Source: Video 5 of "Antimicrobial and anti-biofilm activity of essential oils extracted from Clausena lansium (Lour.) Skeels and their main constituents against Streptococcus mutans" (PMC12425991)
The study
The authors extract essential oils from the leaves, seeds and peels of the plant Clausena lansium and test what they do to growth, biofilm formation and virulence gene expression in Streptococcus mutans UA159, a bacterium linked to dental caries.

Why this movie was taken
It is one of a set comparing wells with medium only, untreated bacteria, and bacteria given each oil at three doses. By file number and the supplement list, this well has bacteria in BHI broth with leaf oil (EOL) at 0.06 mg/mL, half the minimum inhibitory concentration; no treatment label is printed in the frames. The greyscale view shows one well of a 96-well plate, apparently by transmitted light, with no fluorescent marker described. Lionheart FX live cell imager, 4× magnification, 37°C, 5% CO2. The paper states one image every 30 min for 48 h, but the file has only 72 frames and no clock, so exact frame times are unsure. Scale bar 2000 µm.

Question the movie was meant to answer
Does biofilm form in the well at this dose of leaf oil, and if so, when and how?

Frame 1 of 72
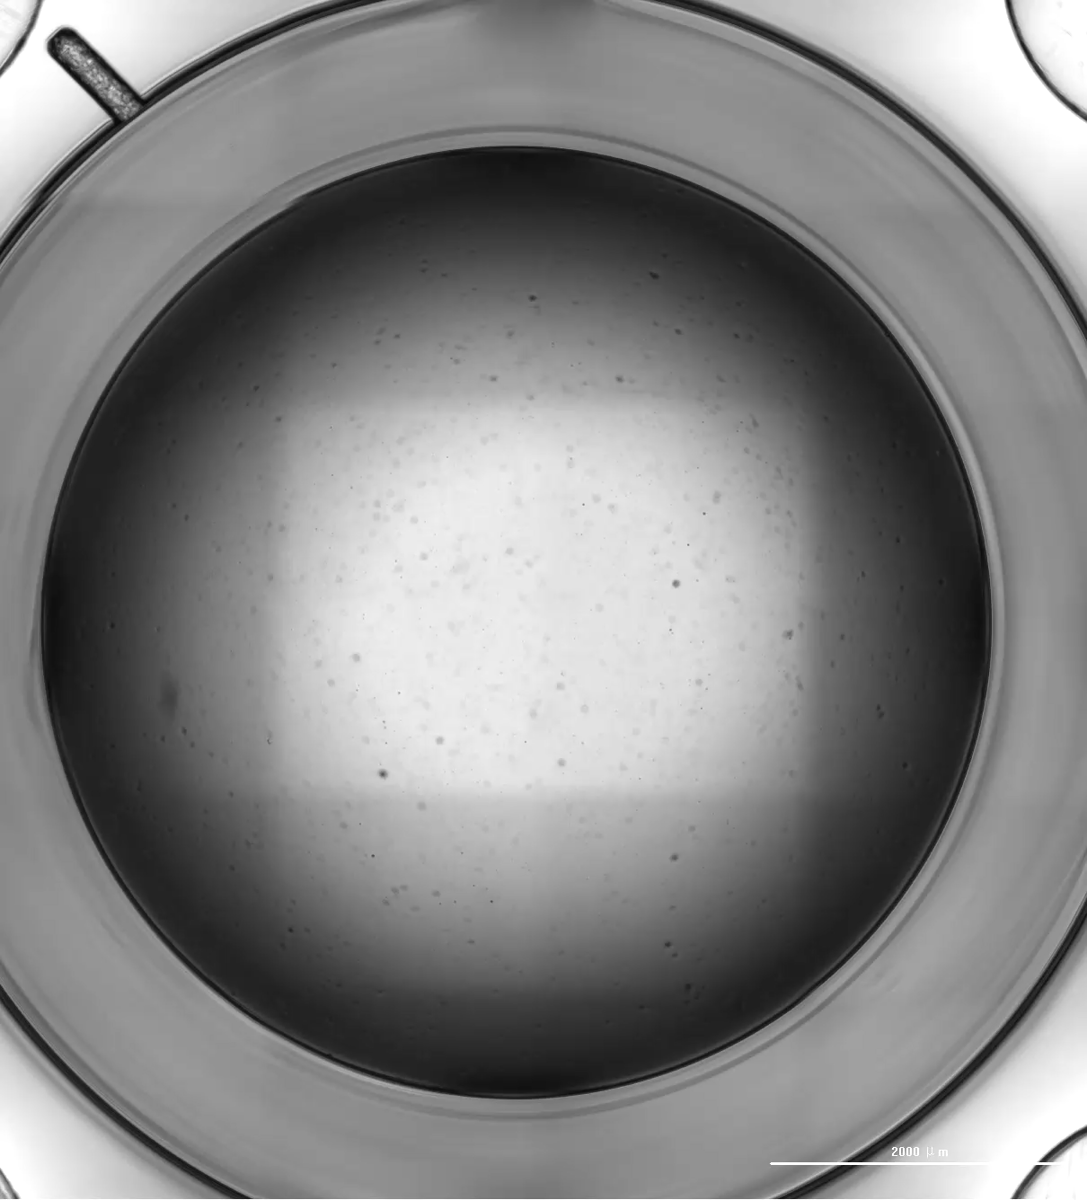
Streptococcus mutans has not yet built a visible biofilm in this well: the floor transmits light freely, with no continuous film and no granular texture. The inoculated cells are chains of cocci less than 1 µm wide, too small to resolve at 4×, so a clear well means low biomass rather than absence of bacteria.

In other work, S. mutans attaches through surface adhesins such as SpaP and, when sucrose is available, its glucosyltransferases make sticky glucans that pack dividing chains into dense microcolonies; in plain BHI the chains stay loose and spread out (PMC13101519). Microcolonies grow and merge into a matrix-enclosed film, where fermentation of sugar to lactic acid can demineralise enamel. Whether this broth contains added sucrose is not stated, so the balance between these routes is unknown here.

Leaf oil at half the inhibitory dose should leave some capacity to grow. Its hydrophobic components probably partition into the membrane, and the test is whether that stress delays or weakens growth, attachment or matrix production.

The scattered spots, many blurred and up to roughly 70 µm across, are far larger than single cells. The medium-only well has almost none, which argues against condensation, but so does the well with the most leaf oil, so oil droplets alone do not explain them either. Preformed bacterial clumps, perhaps with bound oil, are possible; only growth in place would mark them as colonies. The dark periphery also rims the medium-only well, so it is meniscus shading rather than bacteria.

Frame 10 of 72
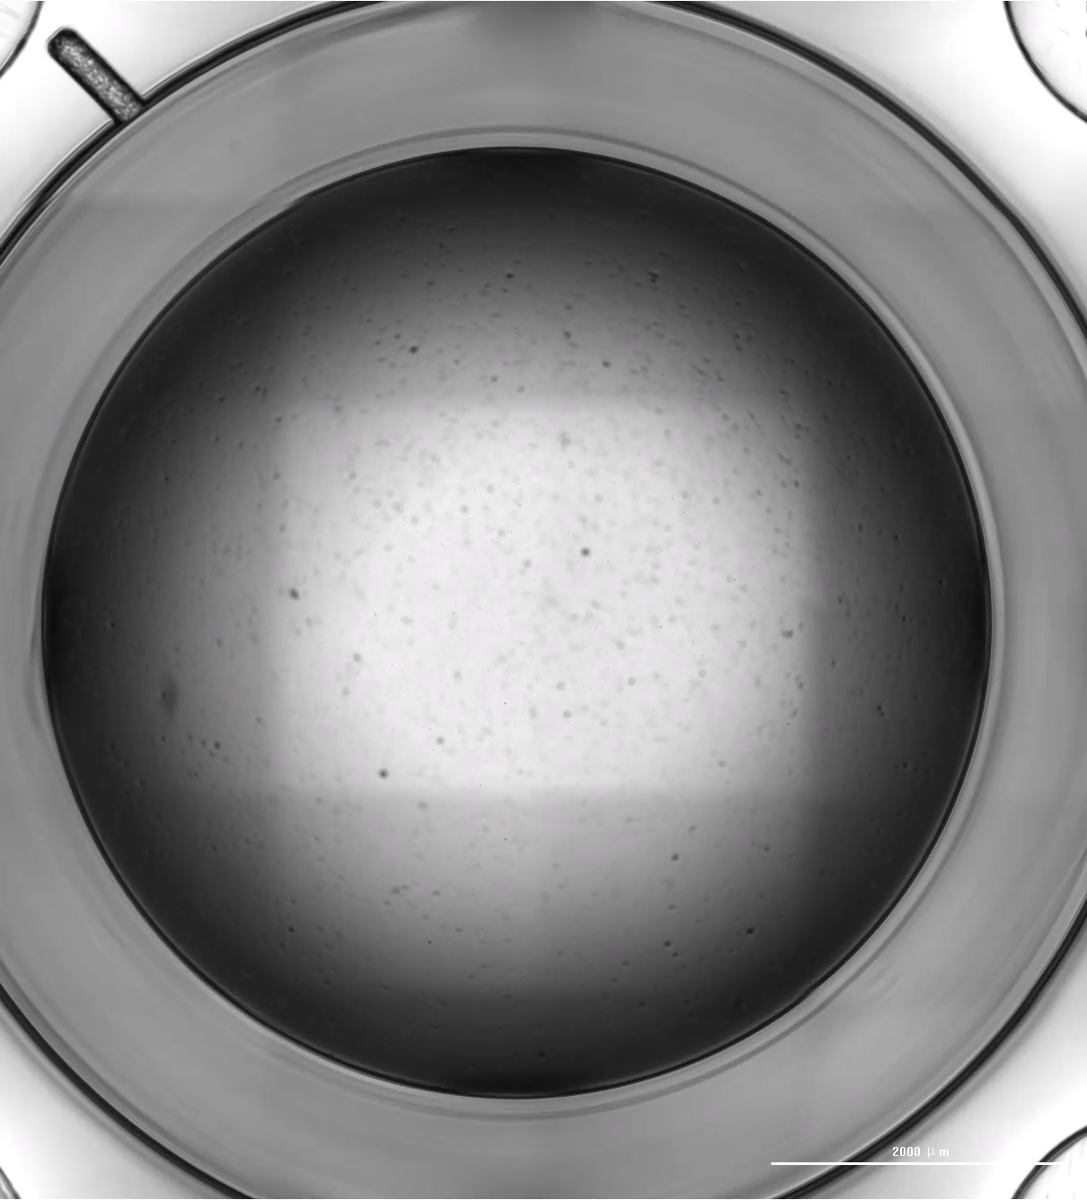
Streptococcus mutans is already held back in this well: at frame 10, roughly 4.5 to 6 h if the interval was 30 to 40 min, the centre transmits as much light as at the start and no film covers the floor. In the untreated well the same broth clouds from about frames 4 to 5, loses more than half its light by frame 7 and passes only about a sixth by frame 10. The clear well therefore means far less growth than untreated cells achieve. Membrane stress from the oil is the likely reason, through killing, a longer lag or slower division, although only one untreated well is available.

Several dark spots are lost or appear between the first frame and frame 3, then hold position without obvious enlargement, which fits settling or drifting particles better than colonies. Faint, blurred spots become gradually more numerous. They are absent from the medium-only well and from the well with the most oil, so condensation or oil droplets alone are poor explanations; small bacterial clumps that barely grow, perhaps with bound oil, are possible. Their stretched shapes toward the well edge fit viewing through the curved meniscus.

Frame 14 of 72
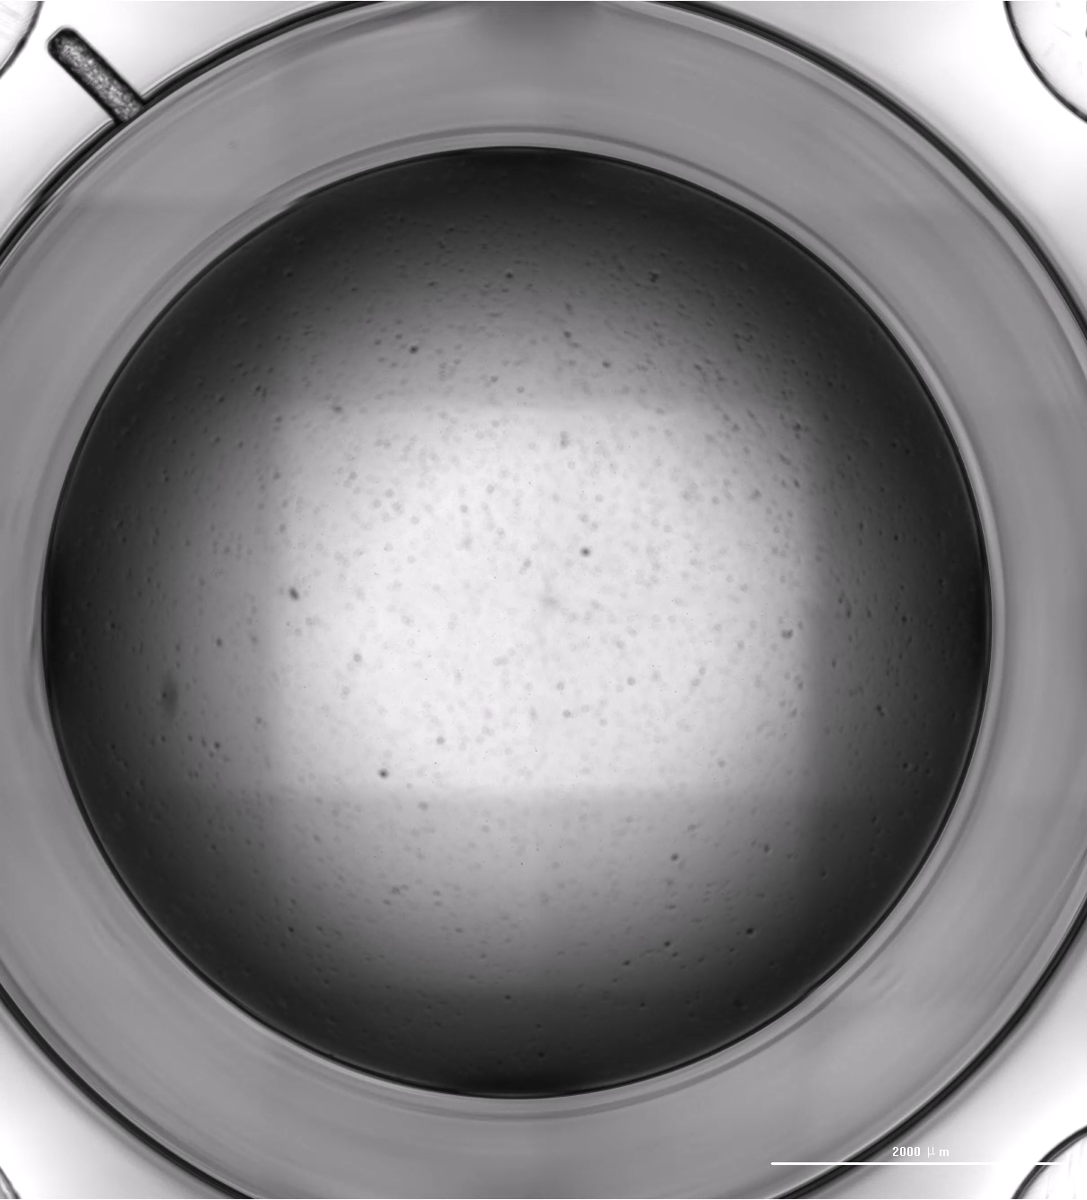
Streptococcus mutans still has not formed a visible film on the well floor at roughly 6.5 to 9 h. Light passes through the centre about as freely as before, and the small brightness steps that come and go at tile borders are stitching, not clouding of the broth. The untreated well has meanwhile become nearly opaque, passing less than a tenth of its starting light. Half-inhibitory oil is therefore associated with a strong hold on population growth, not merely with weaker attachment; division may continue, but chains and small clusters remain unresolved at 4×.

The one gradual change is that faint, blurred spots continue to increase across the well, giving it a more mottled look, while the larger dark spots keep their places without clear growth. Multiplying microcolonies on the floor would be expected to enlarge in place and link up, and neither is seen. The well at the full inhibitory dose develops the same speckling, but the medium-only well and the well with the most oil do not. That pattern suggests stalled bacterial clumps or clumps carrying oil rather than condensation, though the spots cannot be identified without a label.

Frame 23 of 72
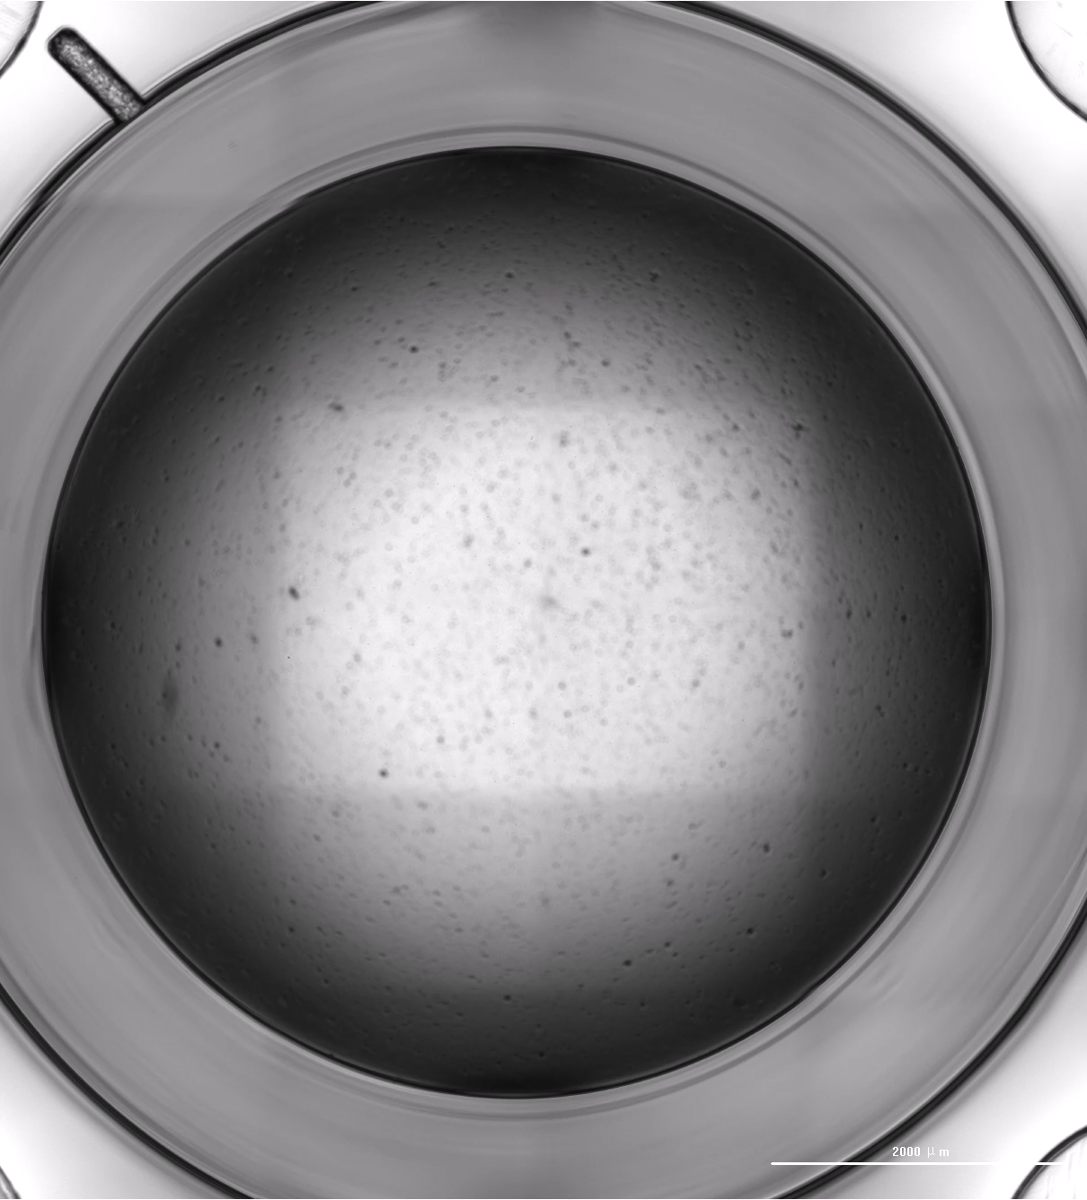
Streptococcus mutans still has no visible biofilm at roughly 11 to 15 h: no granular film spreads over the floor, and the well centre transmits light about as freely as at frame 14. The untreated well is almost completely dark by now, so growth here is delayed by many hours rather than merely sparse on the floor. Membrane stress from the oil is the most plausible cause; killing of most of the inoculum and a prolonged lag would look alike.

The faint blurred spots become more numerous and slightly more distinct, gradually and without a burst, while most larger dark spots hold their size and position. The faint spots stay separate, with none seen spreading or linking into a sheet as expanding microcolonies should. One, near the well centre, emerged around frame 9 and has darkened more than almost all others since frame 14, but it remains small and faint, so it is only a candidate for growth. The rest could be stalled bacterial clumps or clumps with bound oil, because neither medium alone nor the highest oil dose produces them.

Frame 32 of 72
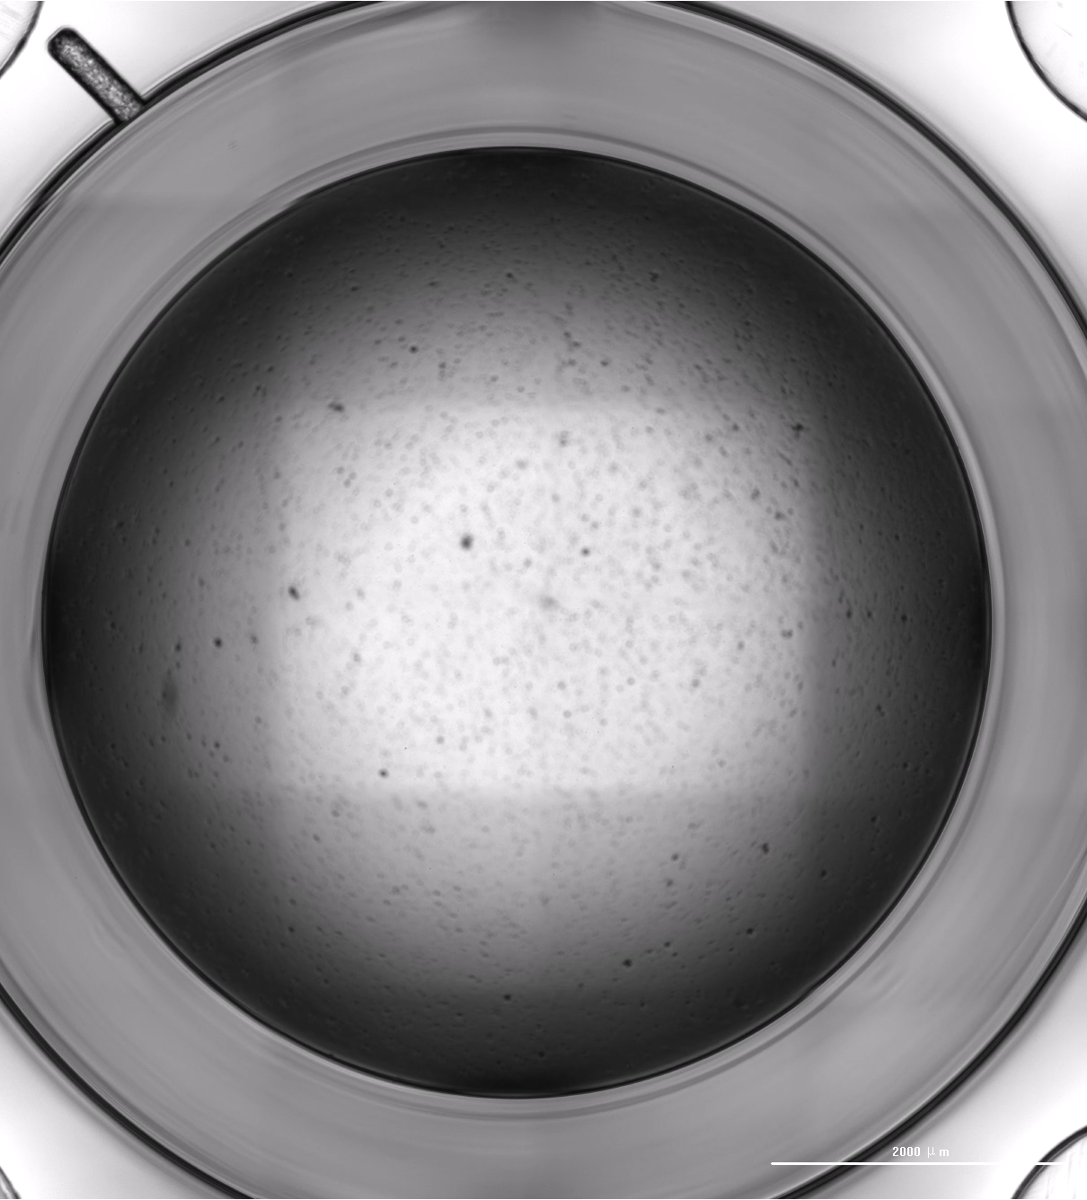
Streptococcus mutans still shows no film on the well floor at roughly 15.5 to 21 h, and light passes freely through the centre. The new event is local: the faint spot near the well centre darkens and enlarges in place. Its contrast rises by about half from frame 23 to frame 27, then nearly doubles by frame 32, when it reaches roughly 70 µm. The darkening therefore speeds up continuously, as expected of multiplying cells.

Growth in place is what I said would mark a colony, so this is the first real candidate for an attached microcolony, perhaps started by a few cells that tolerate the oil. Most surrounding spots hold their contrast and do not shrink, which gives no support to a droplet growing at its neighbours' expense. The well at the full inhibitory dose shows the same speckling but no such growing focus at this stage, so escape from the oil seems to come sooner at the lower dose. Spread into a granular, irregular patch, or new foci elsewhere, would strengthen the case. A single clear focus points to sparse, delayed colonisation, not well-wide biofilm.

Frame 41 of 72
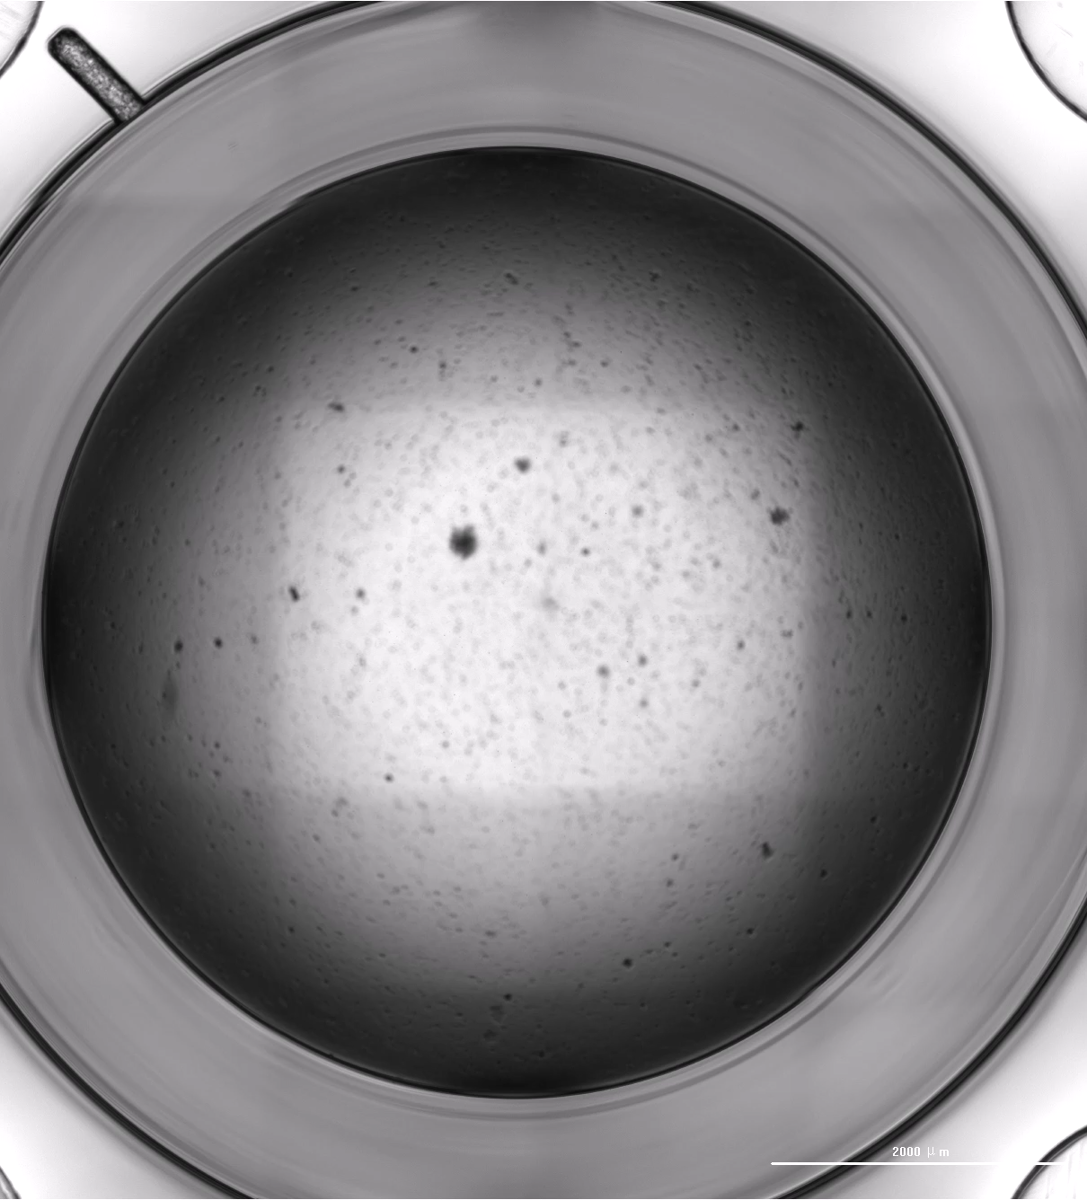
Streptococcus mutans now appears to be building scattered microcolonies at roughly 20 to 27 h, though not a continuous biofilm. The first candidate near the well centre enlarges steadily in place, from roughly 70 to 180 µm, and gains a lobed, irregular outline. Two more spots, which had begun to darken faintly by about frames 29 to 33, become clear by frames 35 to 37. Several smaller ones become distinct by frame 41, including a close pair near the well edge.

The lobes and new foci are what I would expect of bacteria; surface tension should keep a free oil or water droplet rounder. Most faint spots stay static, and some weaken, so many of the clumps or particles they represent are not growing.

Dividing chains probably stay joined by adhesins and matrix, making dense clumps while the broth between them remains clear. That is a different form of growth from the untreated well, where the whole field went dark. The staggered start could mean that only some cells or aggregates have recovered from oil stress, or that few survived to found colonies.

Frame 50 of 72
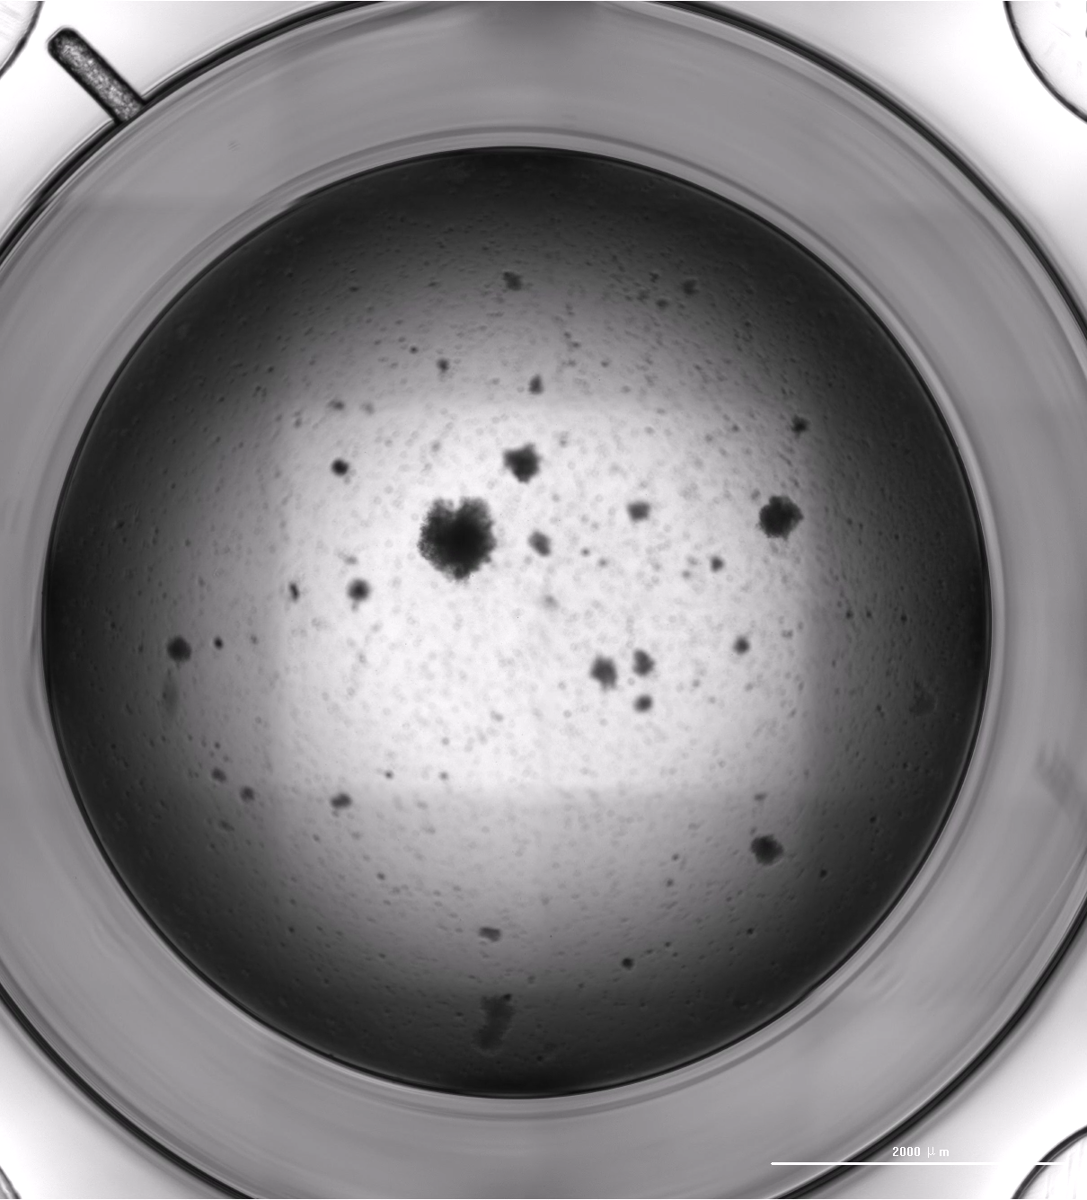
Streptococcus mutans is now in vigorous biofilm growth at roughly 24.5 to 33 h, mainly as separate microcolonies rather than a sheet. The oldest, near the well centre, widens from about 180 to 500 µm and becomes dense, with a knobbly, cleft rim. More than a dozen younger foci also enlarge where they sit, including a close trio, which makes bacterial colonies much more convincing than droplets. Near the well edge, the close pair of foci closes its gap from about frame 46 and is one irregular patch by frame 50, the first visible fusion.

The lobes probably arise as daughter chains stay stuck to their parents and each patch of rim grows outward. In other work, dense clusters of this kind form when glucan anchors and bends the chains, whereas chains in plain BHI stay loose (PMC13101519); whether glucan does so here is a guess. The oldest colony's area rises about eightfold, doubling roughly every 1.5 to 2 h if intervals are 30 to 40 min. Such fast spread, so long after the untreated well went dark, suggests that half-inhibitory oil mainly delayed or limited founding.

Many small spots remain static and the broth between colonies stays clear, so visible biomass is concentrated in clumps.

